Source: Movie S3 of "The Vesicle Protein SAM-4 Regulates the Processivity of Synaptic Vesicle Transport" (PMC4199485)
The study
The authors use the touch receptor neurons of living C. elegans, mainly the PLM neurons with their long anterior neurite, to study how synaptic vesicles are transported along axons. They focus on SAM-4, a conserved protein with no identifiable domain structure, found in a genetic screen for mutants with altered synaptic vesicle marker accumulation.

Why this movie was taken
To follow SAM-4 itself in a living neurite. SAM-4 is tagged with TagRFP (red) and expressed in touch neurons from the mec-7 promoter (single-copy transgene jsIs1156). The worms also carry the synaptic vesicle marker GFP-RAB-3 (green), but this file shows only red; it is probably the red channel of the two-colour recording in Movie S1. Spinning-disc confocal, one panel, with green and red exposures of 0.33 s each taken consecutively at 1 s intervals. A related figure shows a PLM neurite segment 30 µm from the soma with anterograde to the left; whether this applies to the movie is not stated. No clock or scale bar is visible; worm stage is not stated.

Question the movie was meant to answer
How is SAM-4-TagRFP distributed along the neurite, and does its signal change position over time?

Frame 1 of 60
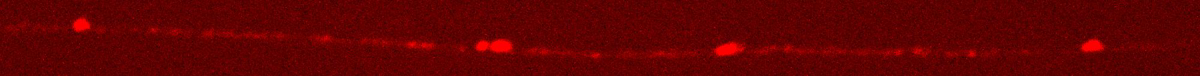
A touch receptor neuron, probably PLM, is using its long, thin neurite as a supply line, carrying synaptic vesicle precursors made in the soma out to distant synapses. In worm axons, the kinesin-3 UNC-104/KIF1A carries these precursors along microtubules, while dynein brings cargo back. Other work identifies SAM-4 as the worm myrlysin, a subunit of the BORC complex, which acts on organelle membranes through the small GTPase ARL-8 to promote kinesin-driven transport. If SAM-4 rides on vesicles, its tag should appear as puncta that travel and pause; if it is mainly cytosolic, it should fill the neurite evenly.

In this frame SAM-4-TagRFP is clearly uneven. It is concentrated in a few large, widely spaced accumulations, one of them a closely apposed pair, with much fainter small puncta strung along the thin neurite between them. This fits SAM-4 on discrete membrane carriers, the dim puncta perhaps being single vesicles or small groups. The large bodies could be clustered vesicles, lysosome-related organelles or aggregated tagged protein; saturated signal hides any internal structure. The following frames will test which puncta move, and whether the large bodies are stationary stores that exchange material with them.

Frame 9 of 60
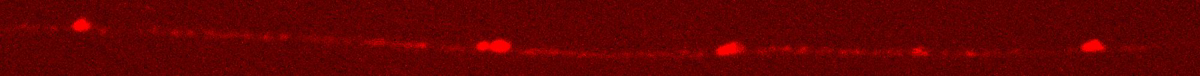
SAM-4 sits in two pools that behave differently: a fixed pool in the large accumulations, and a dim pool along the neurite that includes moving carriers. Over these 8 s every large body, including the apposed pair, holds its place, so the neurite is not sliding.

Between the third body and the pair, a SAM-4 punctum runs toward the pair during the first 3 s, advancing a similar distance in each exposure before it is lost among its neighbours. Steps this regular fit a motor-driven vesicle better than diffusion or flicker. If this segment is oriented like the related figure, the run is anterograde, but the soma is not in view.

Other carriers are held. Of two small puncta between the last two large bodies, the middle one, about halfway along, and a farther one about two-thirds of the way to the last body both stay put, probably paused or tethered. Beyond them a still fainter spot creeps toward the third body. In the stretch before the pair, a distinct punctum is gone within about a second. Exchange with the large bodies is not visible, and saturation could hide it.

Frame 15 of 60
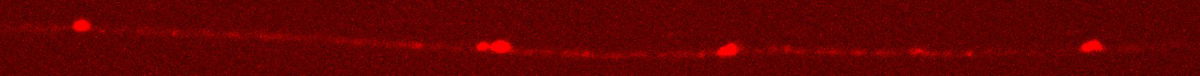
The neurite keeps its division of labour: SAM-4 in the large accumulations stays in place, while the dim pool between them is reshuffled. Just beyond the apposed pair, a SAM-4 punctum brightens and in the next exposure sits a clear step farther from the pair, as a motor-carried vesicle or small group would. This is opposite to the run seen in the first seconds, so carriers probably travel both ways in this stretch, though two positions alone do not prove a run.

The middle and farther puncta between the last two large bodies remain, now for about 14 s. The farther one shifts briefly toward the third body and returns, as a tethered carrier tugged by motors might. The fainter spot beyond them goes on creeping toward the third body.

Within the pair, SAM-4 signal fills most of the narrow gap between the two members for several seconds, then begins to recede. The other large bodies stay equally sharp, so a general focus change is unlikely; small carriers may have lodged there, or the members may have drawn slightly closer. No large body visibly splits or releases a carrier.

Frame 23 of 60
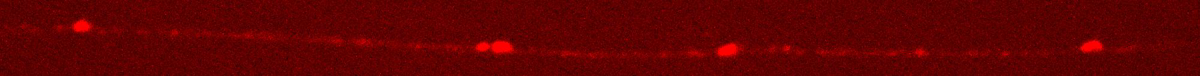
The neurite offers SAM-4 carriers preferred stopping places while other carriers move between them. The punctum that stepped away from the pair is seen one step farther out in the first exposure of this interval, so it made a short run of about equal steps away from the pair, probably retrograde, before being lost. The patch that then brightens nearer the pair and holds its place is more likely a separate stopping site than the same carrier turning back.

Between the last two large bodies, the middle punctum persists throughout. The farther one fades nearly to background for about 4 s and then reappears at the same spot, so carriers may be leaving and being replaced, or one tethered carrier may be flickering. The fainter spot beyond it has stopped creeping and stays at one site, while another faint punctum moves from the last body's side toward the third body for about 5 s.

Before the pair, two more sites become steadily marked, so that stretch has preferred places too. The gap within the pair opens again, which shows that its earlier filling was reversible. The large bodies remain in place with no visible release or capture.

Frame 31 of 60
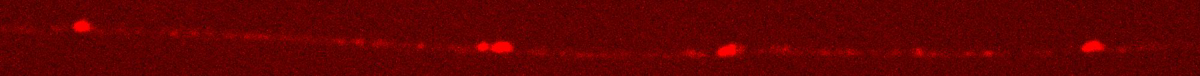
A SAM-4 carrier leaves one stopping place and moves to another. Beyond the farther punctum, the spot that had been holding still sets off about 1-2 s into this interval, advances toward the third body for about 3 s, and stops where a weak spot already lay. The site it left loses its signal and the site it reached becomes bright and then stays fixed. This pause, run and pause is how vesicles switching between motor-driven and tethered states behave; in worm motor axons, vesicle precursors mostly pause at microtubule ends (PMC7873188), and the same may apply here.

At almost the same time, the middle punctum sheds part of its signal: it loses about a third of its brightness as a small spot appears on its side toward the last body and remains beside it. It was therefore probably a cluster of several carriers, one or more of which moved in the opposite direction.

On the pair-facing side of the third large body, a SAM-4 patch brightens, briefly resolves into two spots and then blurs, without visibly joining the body. The large bodies stay in place, and the gap within the pair stays open.

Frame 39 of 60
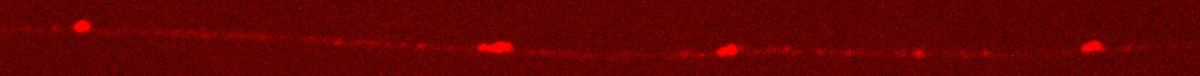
SAM-4 abruptly fills the gap within the apposed pair. The two members are separate for the first second of this interval, then within a single exposure signal bridges them, and it stays to the end. The gap had filled and reopened once before, but this time the members' outline also changes shape. Carriers probably lodged between the two bodies, or the bodies drew together; the other large bodies stay equally sharp, so a general focus change is unlikely. Fusion is not shown.

The middle punctum between the last two large bodies becomes whole again. Its smaller neighbour on the side toward the last body draws back over about 6 s, first stretching the punctum and then merging with it, and its brightness recovers. Reversible separation of this kind fits a small cluster of carriers pulled apart and brought together by motors or tethers. The carrier that had recently stopped beyond it dims but keeps its new place, while the farther punctum's old site is now nearly empty.

A small punctum just before the pair also stays put. Farther back toward the first body, one bright stopping site loses its signal about 3-4 s into the interval, with no departing carrier that can be followed.

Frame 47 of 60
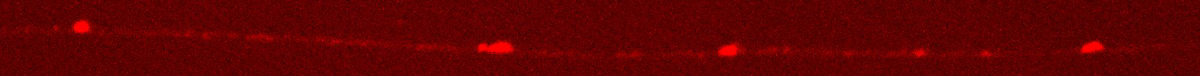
SAM-4 carriers are held more loosely at some sites than at others. On the pair-facing side of the third large body, the patch begins as two spots, then over about 8 s the farther one spreads and dims until only a weak, uneven signal remains. Its carriers probably dispersed along the neurite, or a few left, but none is seen joining the body, and bleaching could add to the dimming.

Firmer tethering holds elsewhere. Between the last two large bodies, the middle punctum, bright again since its neighbour rejoined it, stays at one site, and the carrier beyond it fades and recovers in place. The small punctum just beyond the third body also recurs, sometimes with a faint neighbour toward that body. The small punctum just before the pair holds its place and blurs only in the latest exposure, as diffuse signal appears between it and the pair; one exposure is too little to tell an arriving carrier from flicker.

Within the pair, signal still bridges the two members, and a narrow waist argues against complete fusion. The large bodies stay in place.

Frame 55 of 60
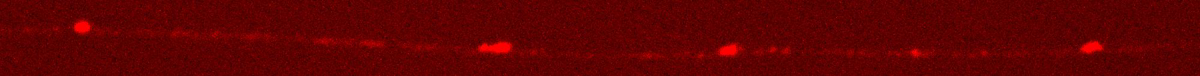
A SAM-4 carrier makes a short run and stops at an occupied site. From the pair's side, a compact punctum advances toward the first large body over about 4 s, covering a little more ground in each of several exposures, and reaches the small punctum that has been held just before the pair. The two lie side by side for a second or two and then form one broader patch. The run goes the same way as the one seen in the first seconds of the movie, probably anterograde, and suggests that a stopping site can hold more than one carrier.

Between the last two large bodies, the middle punctum and the carrier beyond it each shift slightly toward the third body and then hold, so their tethers are not rigid. Just beyond the third body, two small puncta recur side by side, either as adjacent holding sites or as a small cluster.

In the open stretch from the first body, dim signal alternates between short clusters and a nearly even line, ending as two elongated patches; small vesicle groups probably gather and disperse there. The large bodies stay fixed, with no visible release or capture.

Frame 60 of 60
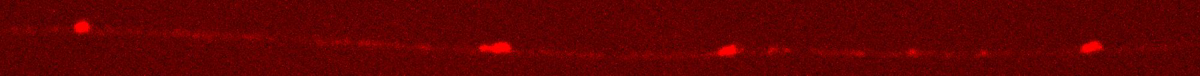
SAM-4 ends the recording as it began, split between fixed accumulations and a dim pool of held and moving carriers. In the open stretch before the pair, a faint patch drifts slowly toward the pair for about 3 s, opposite to the last clear run, while the patch midway between the pair and the third body disperses. Just beyond the third body, the punctum of the side-by-side two that lies nearer to it brightens in the last 2-3 s, probably because a carrier arrived, although none is seen coming in.

The middle punctum and the carrier beyond it hold their sites. The middle one dims, perhaps losing a carrier or bleaching. A faint new punctum lies between it and the third body in the last exposures, too weak to establish a run.

Over about a minute, the pattern favours SAM-4 on discrete, partly mobile carriers over a purely even cytosolic pool. In the two-colour recording of this same neurite, GFP-RAB-3 puncta accompany the clear SAM-4 runs, so those carriers are probably synaptic vesicle precursors.

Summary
Touch neurons supply distant synapses by moving vesicle precursors along axonal microtubules. Other work places myrlysin (SAM-4) in BORC, which acts through ARL-8 to promote UNC-104-driven transport in worms (PMC10527734, PMC7478246). Here SAM-4 occupied two pools throughout (0-59 s). The large, bright accumulations held their places, showing that the neurite was not sliding. Between them lay dim carriers, some held at fixed sites and some moving. Puncta ran from the third body's side toward the pair at 0-3 s, away from the pair at 13-15 s, and from the pair's side toward the first body at 47-51 s. At 23-26 s a held carrier moved to a second stopping site nearer the third body and stayed. The middle punctum between the last two bodies shed a small neighbour at about 24 s and regained it by 38 s. Signal filled the gap within the pair at about 8-13 s, receded, then bridged it again within one exposure at 32 s and remained, with a waist. No large body visibly released or captured a carrier. The dim pool weakened by about a fifth to almost half, depending on the stretch, probably partly from bleaching.

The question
The movie answers both parts. Distribution: SAM-4-TagRFP is uneven, with a few large accumulations and many faint puncta, in every frame from 1 to 60; a cytosolic fraction could lie beneath them. Position: the large bodies stay fixed, while small puncta change place, most clearly in frames 1-4, 14-16, 24-27 and 48-52. Across the dim pool, second-to-second shifts are biased toward the first body. That is probably anterograde, since the related figure has anterograde this way, but the soma is not in view. Movie S1 is the same recording with GFP-RAB-3, and RAB-3 puncta follow these four runs, offset by little more than the time between the two exposures allows. SAM-4 therefore probably travels with synaptic vesicle precursors. Without a scale, speeds in micrometres are not available, and most dim puncta cannot be followed individually.

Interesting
First, SAM-4 carriers share stopping sites. Small puncta recur at fixed places, and two runs end at places already occupied. These sites could be microtubule ends, where most vesicle-precursor pauses occur in a worm motor neuron (PMC7873188), or clusters of stalled carriers. I am confident of the sites and the two arrivals, but unsure of the cause. A microtubule-end marker with faster imaging, plus local photobleaching, would distinguish them.

Second, the large bodies stay put for a minute. They could be clustered vesicles, lysosome-related organelles or tag aggregates. Movie S1 shows GFP-RAB-3 at them, partly offset from SAM-4, which fits mixed clusters. In PLM, lysosomal markers CTNS-1 and RAB-7 were confined to the first 25 µm of the neurite (PMC11081264), so the lysosomal reading depends on where this segment lies. Their immobility is clear; their identity is a guess. Lysosomal markers, endogenous tagging with another fluorophore and unsaturated photobleaching would test it.

Third, the gap within the paired bodies fills, reopens and is then bridged within one second. This could mean carriers lodging between them, tethering or early fusion. The other bodies keep their sharpness, so a general focus change is unlikely, but local movement in depth remains possible. Z-stacks with a membrane marker and photoactivation of one member would test for shared contents.

